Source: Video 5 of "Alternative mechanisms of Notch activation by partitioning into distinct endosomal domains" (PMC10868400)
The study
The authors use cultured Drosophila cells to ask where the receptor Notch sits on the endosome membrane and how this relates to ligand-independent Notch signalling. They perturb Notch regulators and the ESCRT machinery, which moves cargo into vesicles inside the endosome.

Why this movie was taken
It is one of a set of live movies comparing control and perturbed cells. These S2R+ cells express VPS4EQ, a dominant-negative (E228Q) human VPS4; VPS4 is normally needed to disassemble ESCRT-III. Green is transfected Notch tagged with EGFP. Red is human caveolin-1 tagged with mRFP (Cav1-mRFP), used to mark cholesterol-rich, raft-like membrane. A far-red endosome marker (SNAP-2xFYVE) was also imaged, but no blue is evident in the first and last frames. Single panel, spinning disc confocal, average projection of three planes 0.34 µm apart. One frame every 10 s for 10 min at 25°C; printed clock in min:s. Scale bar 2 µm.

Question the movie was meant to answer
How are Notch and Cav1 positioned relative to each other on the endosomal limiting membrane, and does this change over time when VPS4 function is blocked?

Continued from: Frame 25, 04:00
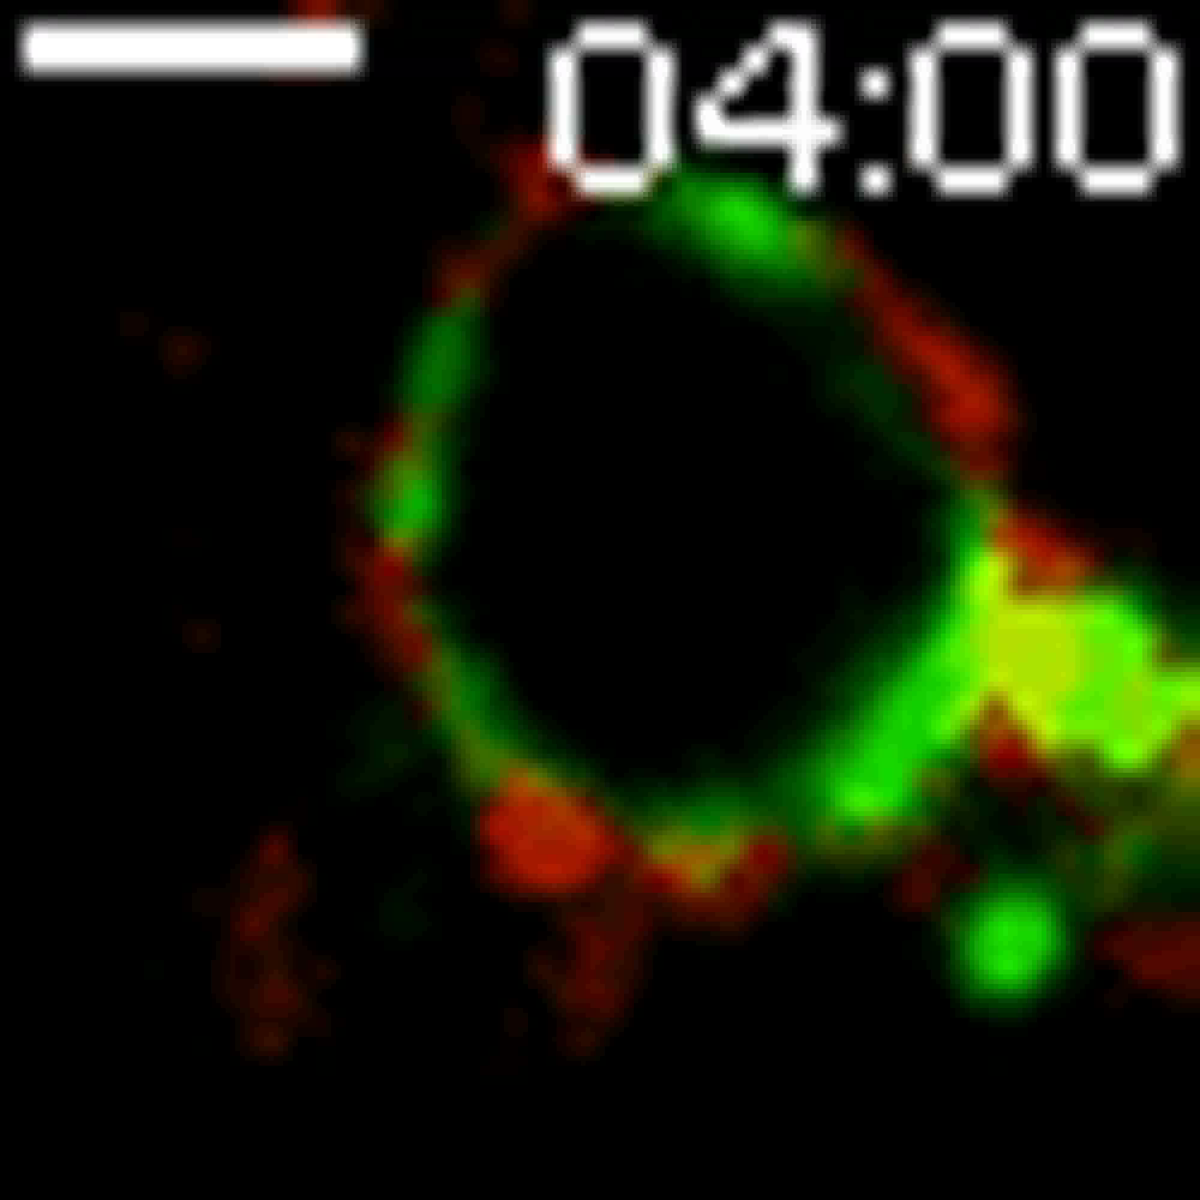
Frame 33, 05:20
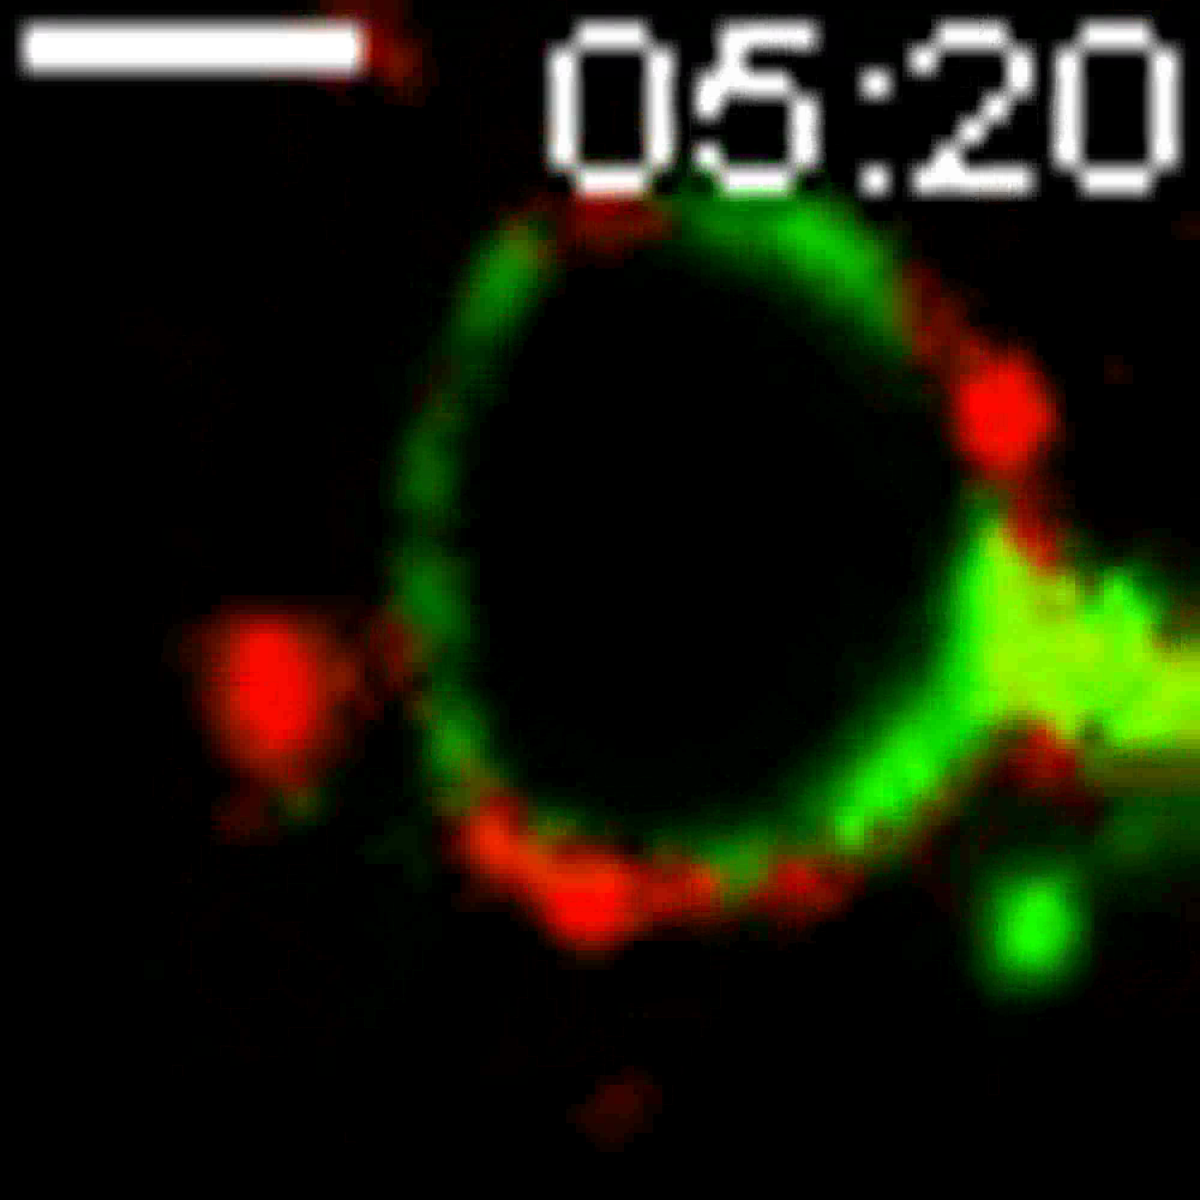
The limiting membrane coarsens again, so the fine patchwork at 04:00 was temporary. The flank opposite the small Notch domain first opens a gap nearly 2 µm long at 04:20, which has largely closed by 04:30, fast enough that a brief change of imaged plane is likely. By 04:50 Notch is nearly continuous there, with most of the interrupting Cav1 gone. As the endosome rounds up, the small Notch domain lengthens toward the junction, and the Cav1 strip there condenses by about 04:30 into a bright, outward-bulging spot that persists. Reversible domain coalescence could explain this, but the bulge makes a Cav1-rich bud or attached vesicle more plausible than I judged at 03:40.

Cav1 vesicles contact or closely approach the rim without clear fusion. One meets the main Cav1 patch around 04:30, then separates and fades by 05:10; the patch then spreads along the rim. Another, with a little Notch at its edge, nears the Notch-rich flank. A narrow Cav1 strand joins it to the rim at 04:40, is hard to see at 04:50, and is replaced by fainter bridging Cav1 from 05:00 to 05:20, so a tether or tubule is plausible. Their brightening may partly reflect focus.

The long Notch domain stays anchored, and the lumen still gains no Notch.

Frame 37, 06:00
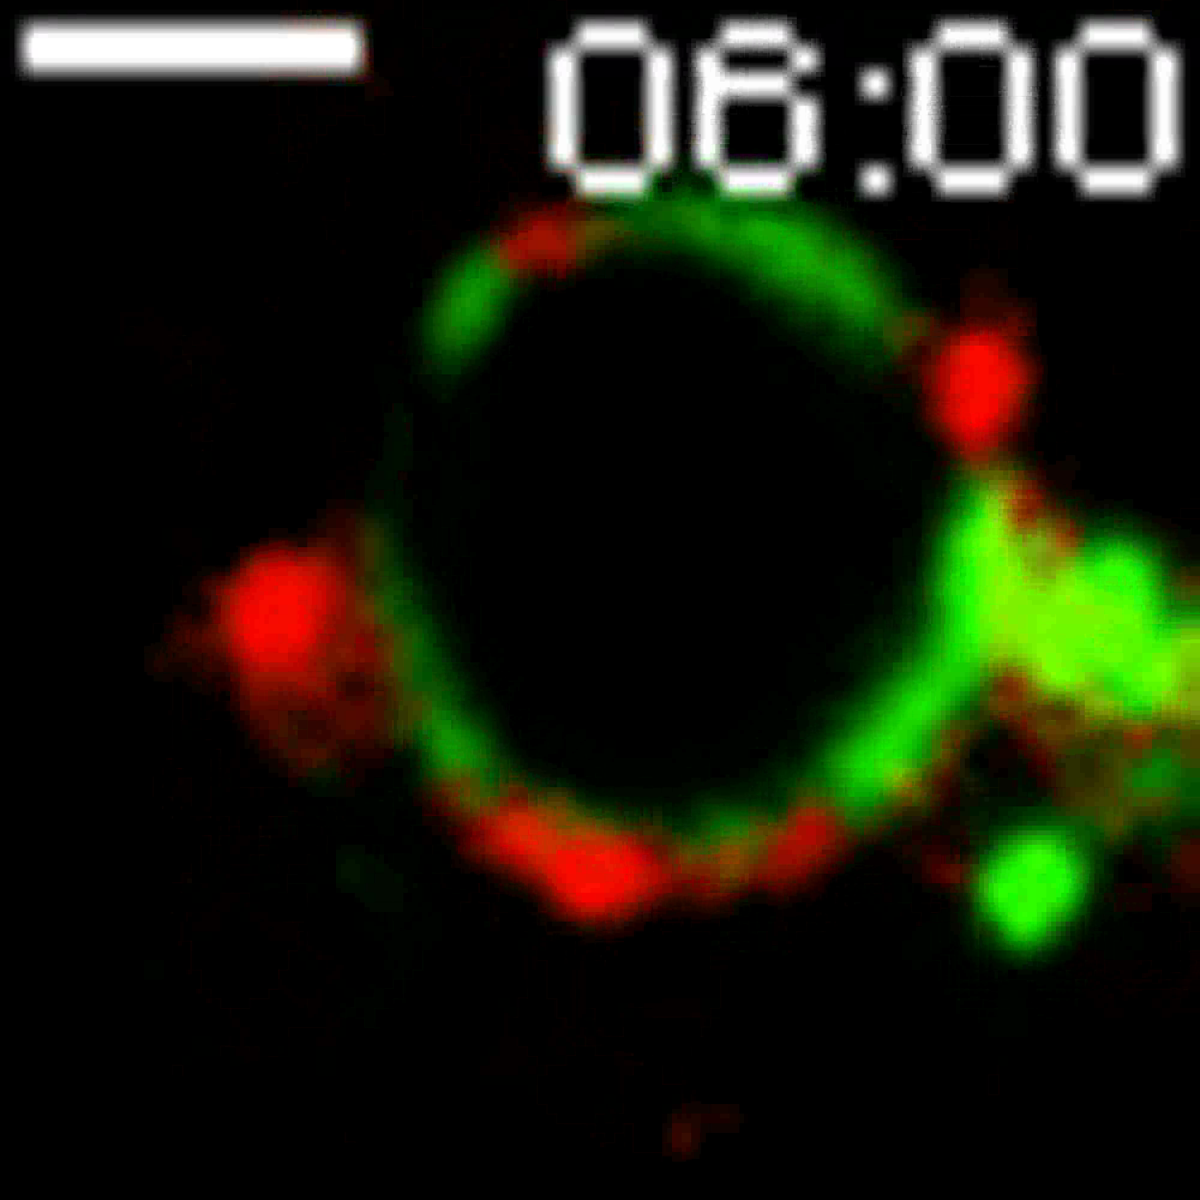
Notch withdraws from the middle of the flank opposite the small Notch domain, leaving a stretch of limiting membrane with almost none of either marker. The Notch there thins from 05:30 and a clear gap exists by 05:40, with a compact Notch domain at the far end and a longer stretch facing the neighbouring Cav1 vesicle. Cav1 does not fill the gap, so Notch-rich and Cav1-rich regions probably do not tile the whole surface; a flank bulging out of the imaged planes could also look depleted.

That flank also bulges toward the Cav1 vesicle, and dim Cav1 increasingly fills the space between them. This strengthens the case for contact or a tether, but the vesicle stays distinct and the facing rim remains Notch-rich, so fusion with Cav1 delivery is not evident.

Over the same 30 s the long Notch domain keeps its place but loses about a quarter of its Notch signal, while the stretch pressed against the docked structure brightens. Notch may be shifting toward that contact, but because the flank and the long domain fade together, a change in the imaged planes is at least as likely. The Cav1 bud near the junction persists as the rim Cav1 beside it dims, perhaps by gathering into it. The main Cav1 patch holds, and the lumen still lacks Notch.

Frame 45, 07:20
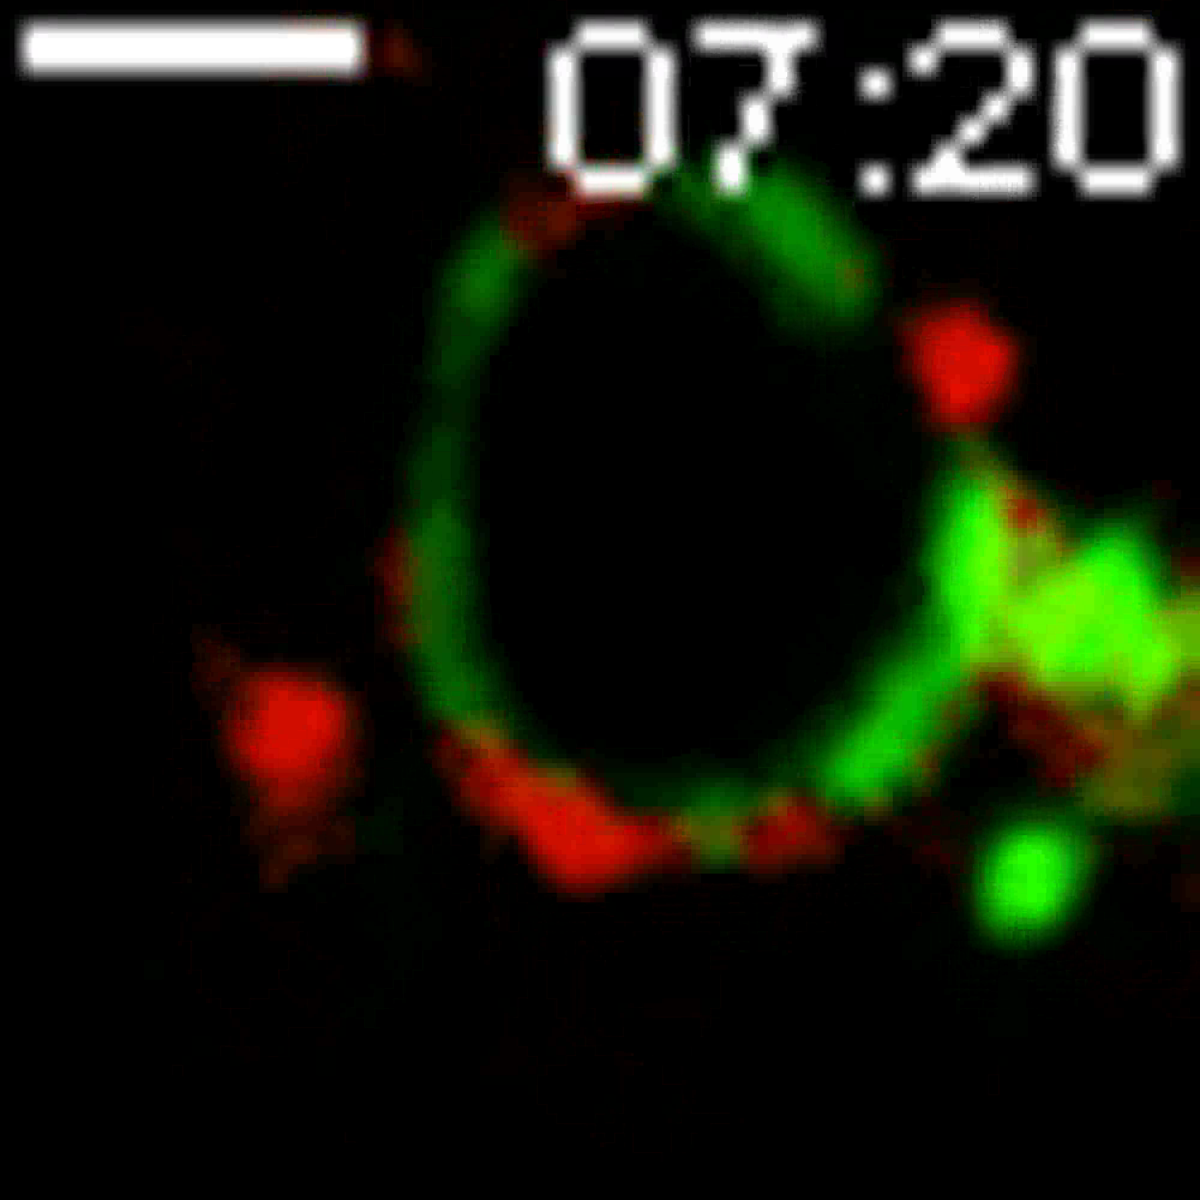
The neighbouring Cav1 vesicle touches the endosome and then lets go, apparently without fully fusing. It lies against the Notch-rich flank at 06:10, is joined to it by a narrow Cav1 strand at 06:30, and is separate by 06:40. The strand supports the tether or tubule I suggested earlier. A thin Cav1 strip stays on the outer edge of the flank through 07:20 as the vesicle moves away, perhaps a broken tether or a small membrane transfer. Notch persists beneath it, so contact did not displace Notch.

Notch meanwhile refills the flank, unevenly from 06:40 and almost continuously by 07:20, so the 06:00 gap was temporary. The endosome narrows as this happens, so Notch may have spread back along the membrane or the flank may have returned to the imaged planes.

The small Notch domain shortens and withdraws from the Cav1 bud, leaving intervening membrane poor in both markers. The long Notch domain and main Cav1 patch persist, and the lumen still lacks Notch.

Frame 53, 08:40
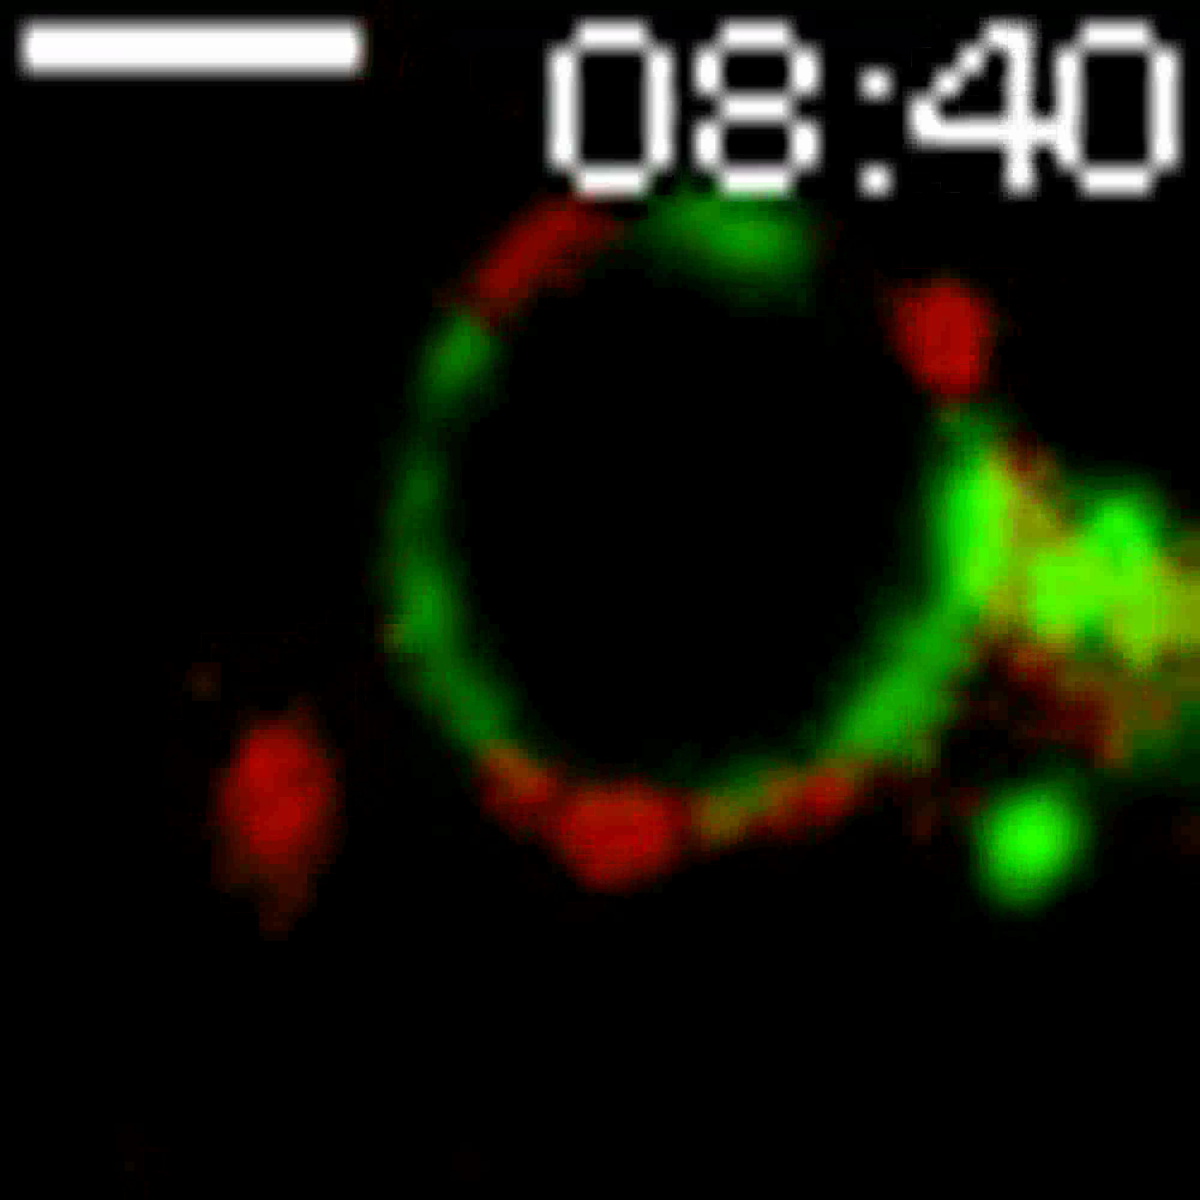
Cav1 gains ground at the end of the endosome farthest from the docked structure, forming a clear domain between two Notch regions. A short, dim patch at 07:20 becomes a longer arc by 08:30, as Notch on the adjoining flank draws back and the borders stay sharp. This again fits distinct membrane regions exchanging area, although the endosome also rounds up, which could change the membrane sampled.

The small Notch domain drifts toward this arc and away from the Cav1 bud, widening the gap poor in both markers to about 0.9 µm. A faint Cav1 strand partly bridges that gap around 08:00 to 08:30, suggesting that the bud is linked to the limiting membrane rather than merely resting nearby.

The free Cav1 vesicle returns to within about 0.3 µm of the Notch-rich flank at 07:50 to 08:00 and sends a faint Cav1 strand toward the rim at 08:20, before pulling away by 08:40. This repeated approach to one stretch of flank makes a tether or track there more plausible. The outer Cav1 strip left on the flank has nearly gone, so any transfer was small or short-lived.

The main Cav1 patch condenses from a strip into an outward-bulging spot with a smaller one beside it, perhaps another budding attempt; none detaches. The long Notch domain persists but dims, and the lumen remains free of Notch.

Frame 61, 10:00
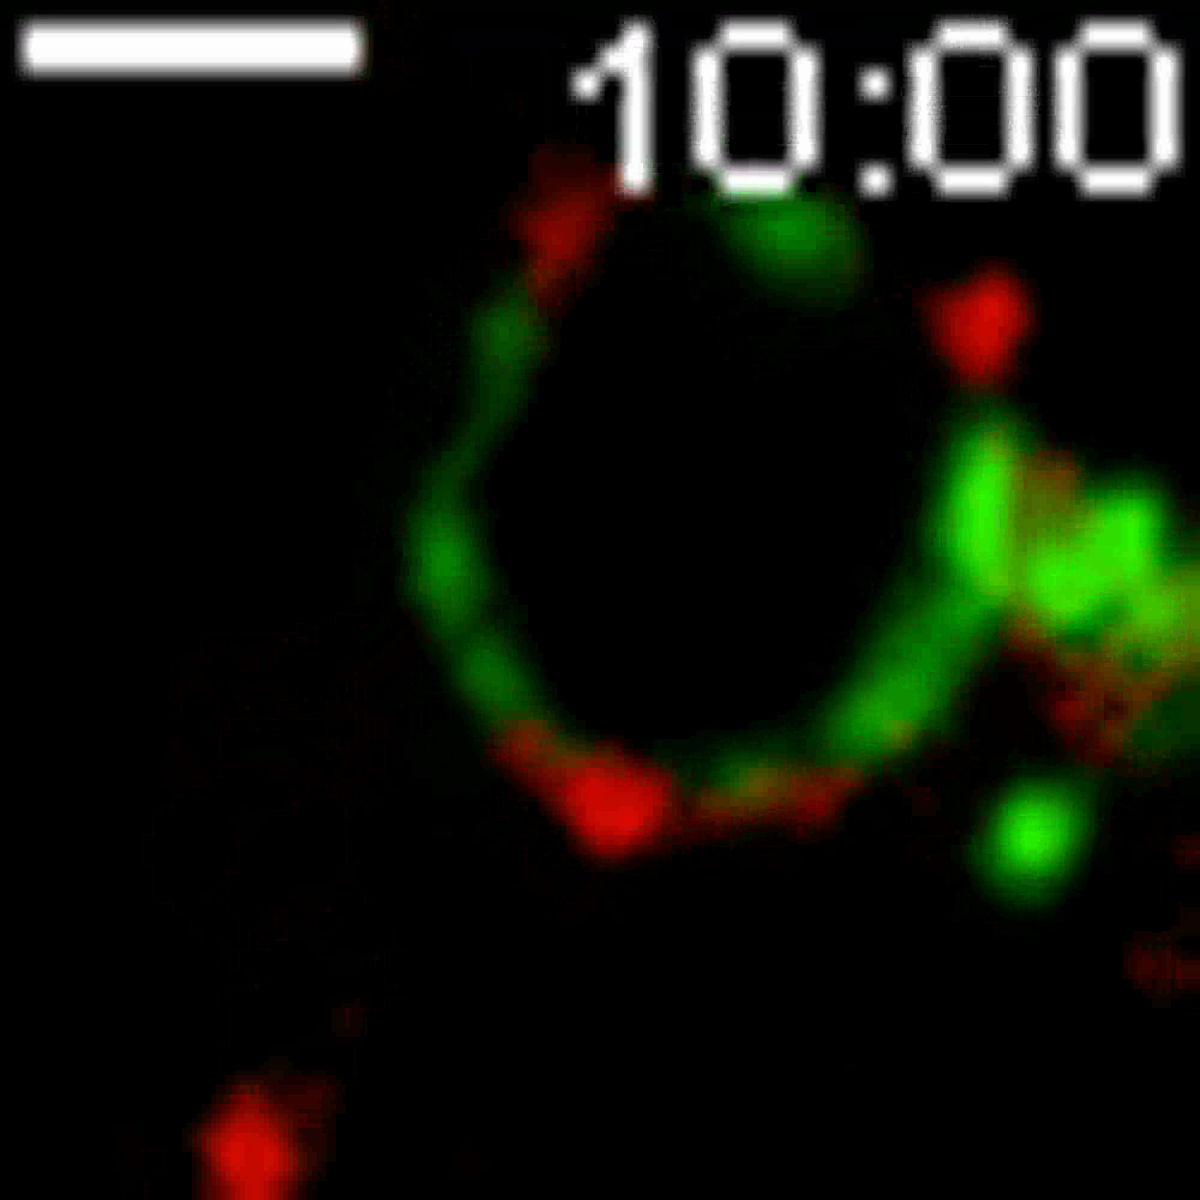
The endosome changes shape considerably while its Notch and Cav1 regions stay distinct. At 09:00 to 09:10 the small Notch domain widens into a dim wedge reaching toward the lumen, then compacts again by 09:20 to 09:30. It stays continuous with the rim and releases nothing visible inside, so it is probably membrane folding inward or tilting into view rather than an internalised vesicle. The Notch-rich flank kinks outward around the same time and thins in Notch near the kink at 09:20 to 09:30. Notch is continuous again by 09:50, and part of the flank bends inward by 10:00. This suggests a slack membrane pushed or pulled from outside. The small Notch domain drifts back toward the Cav1 bud, and a faint Cav1 strand between them around 09:10 to 09:30 fades, so that link is intermittent.

The free Cav1 vesicle drifts slowly away until about 09:30, then moves roughly 1.6 µm in the last 30 s. Cytoskeletal transport is likely, but cytoplasmic flow is possible.

Neither Cav1 bulge detaches, so budding remains unproven. Over ten minutes, Notch and Cav1 borders moved repeatedly without lasting mixing. The long Notch domain kept its place but lost about half its signal after 05:00, more than the separate Notch vesicle beside it, so bleaching is probably not the whole cause. The lumen gained no visible Notch. This fits a fluid but segregated limiting membrane with Notch retained on it when VPS4 is blocked.

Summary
Notch normally leaves the endosome surface when ESCRT-III buds it into intralumenal vesicles, a cycle that needs VPS4. In this VPS4EQ cell, Notch stays on the limiting membrane for ten minutes and neither Notch nor Cav1 appears in the lumen, as expected if sorting is stalled. EGFP dims in acid, so the absence of acid-tolerant Cav1-mRFP is the stronger sign. At 00:00, Notch and Cav1 form patches, with mixed stretches and strong overlap at a docked structure. The patches then keep changing. Small Notch patches drift toward the docked structure; by 03:10 part of one has merged with its Notch and a second has taken its place. Cav1 near the docked structure switches between spot and strip (03:20, 04:00, about 04:30), and the opposite flank breaks up, loses Notch and refills (04:00 to 04:50, 05:40 to 07:20). A Cav1 vesicle reaches that flank by a strand at 04:40, lies against it around 06:00 to 06:30, approaches again at 07:50 to 08:20 and leaves rapidly after 09:30. The long Notch domain and main Cav1 patch keep their places, but the long domain falls to under half its starting brightness, and by 10:00 Notch is brightest next to the docked structure. The membrane is probably fluid, with lipid preference or stalled ESCRT-III restricting mixing.

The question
Partly answered. Notch and Cav1 occupy mostly separate, often adjacent regions of the limiting membrane, with overlap at some borders and at the docked structure. Their borders move within tens of seconds, yet the regions do not mix lastingly. Away from the docked structure, the share of labelled rim carrying both markers falls from about 30% in the first minute to about 10% in the last. Much of that fall comes in the first minute and the rest is slow and uneven, and focus, tilt and fading could add to it. In the companion control movie, Notch puncta instead coincide with Cav1-positive rim and Cav1 fills the lumen; with Tsg101 knocked down, the two markers overlap tightly; with Shrub knocked down, they separate over minutes. This endosome therefore resembles the late, ESCRT-III-stage block more than control, but each condition is one endosome, and those movies average seven planes rather than three. The averaged planes cannot resolve closely apposed membranes, and the movie does not measure signalling.

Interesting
1. Cav1-rich membrane repeatedly rounds into outward bulges without detaching (near the docked structure from about 04:30; the main patch by 08:40). Stalled budding driven by domain-boundary tension is possible, but attached vesicles are too. Confidence is low to moderate. Correlative electron microscopy and FRAP would test continuity. *Drosophila* lacks its own caveolin, so human Cav1 might itself cause bulging; an independent raft marker would check this.

2. Cav1 in the docked structure declines almost steadily relative to Notch, from near parity in the first minute to about a quarter by 10:00, leaving Cav1 mainly at its edges. Sorting between joined compartments could explain this, and Notch arriving from the limiting membrane could contribute. Confidence is low to moderate; Cav1 bleaching or refocusing could contribute, although the main Cav1 patch and the bud stay bright. Volumetric imaging and photoactivated Notch would test it.

3. The Cav1 vesicle's repeated, strand-linked approaches to one flank leave little lasting Cav1 behind, suggesting tethering or brief fusion. Contact is likely; fusion is uncertain. Photoactivated Cav1 would reveal transfer, and microtubule disruption would test whether its departure is motor-driven.

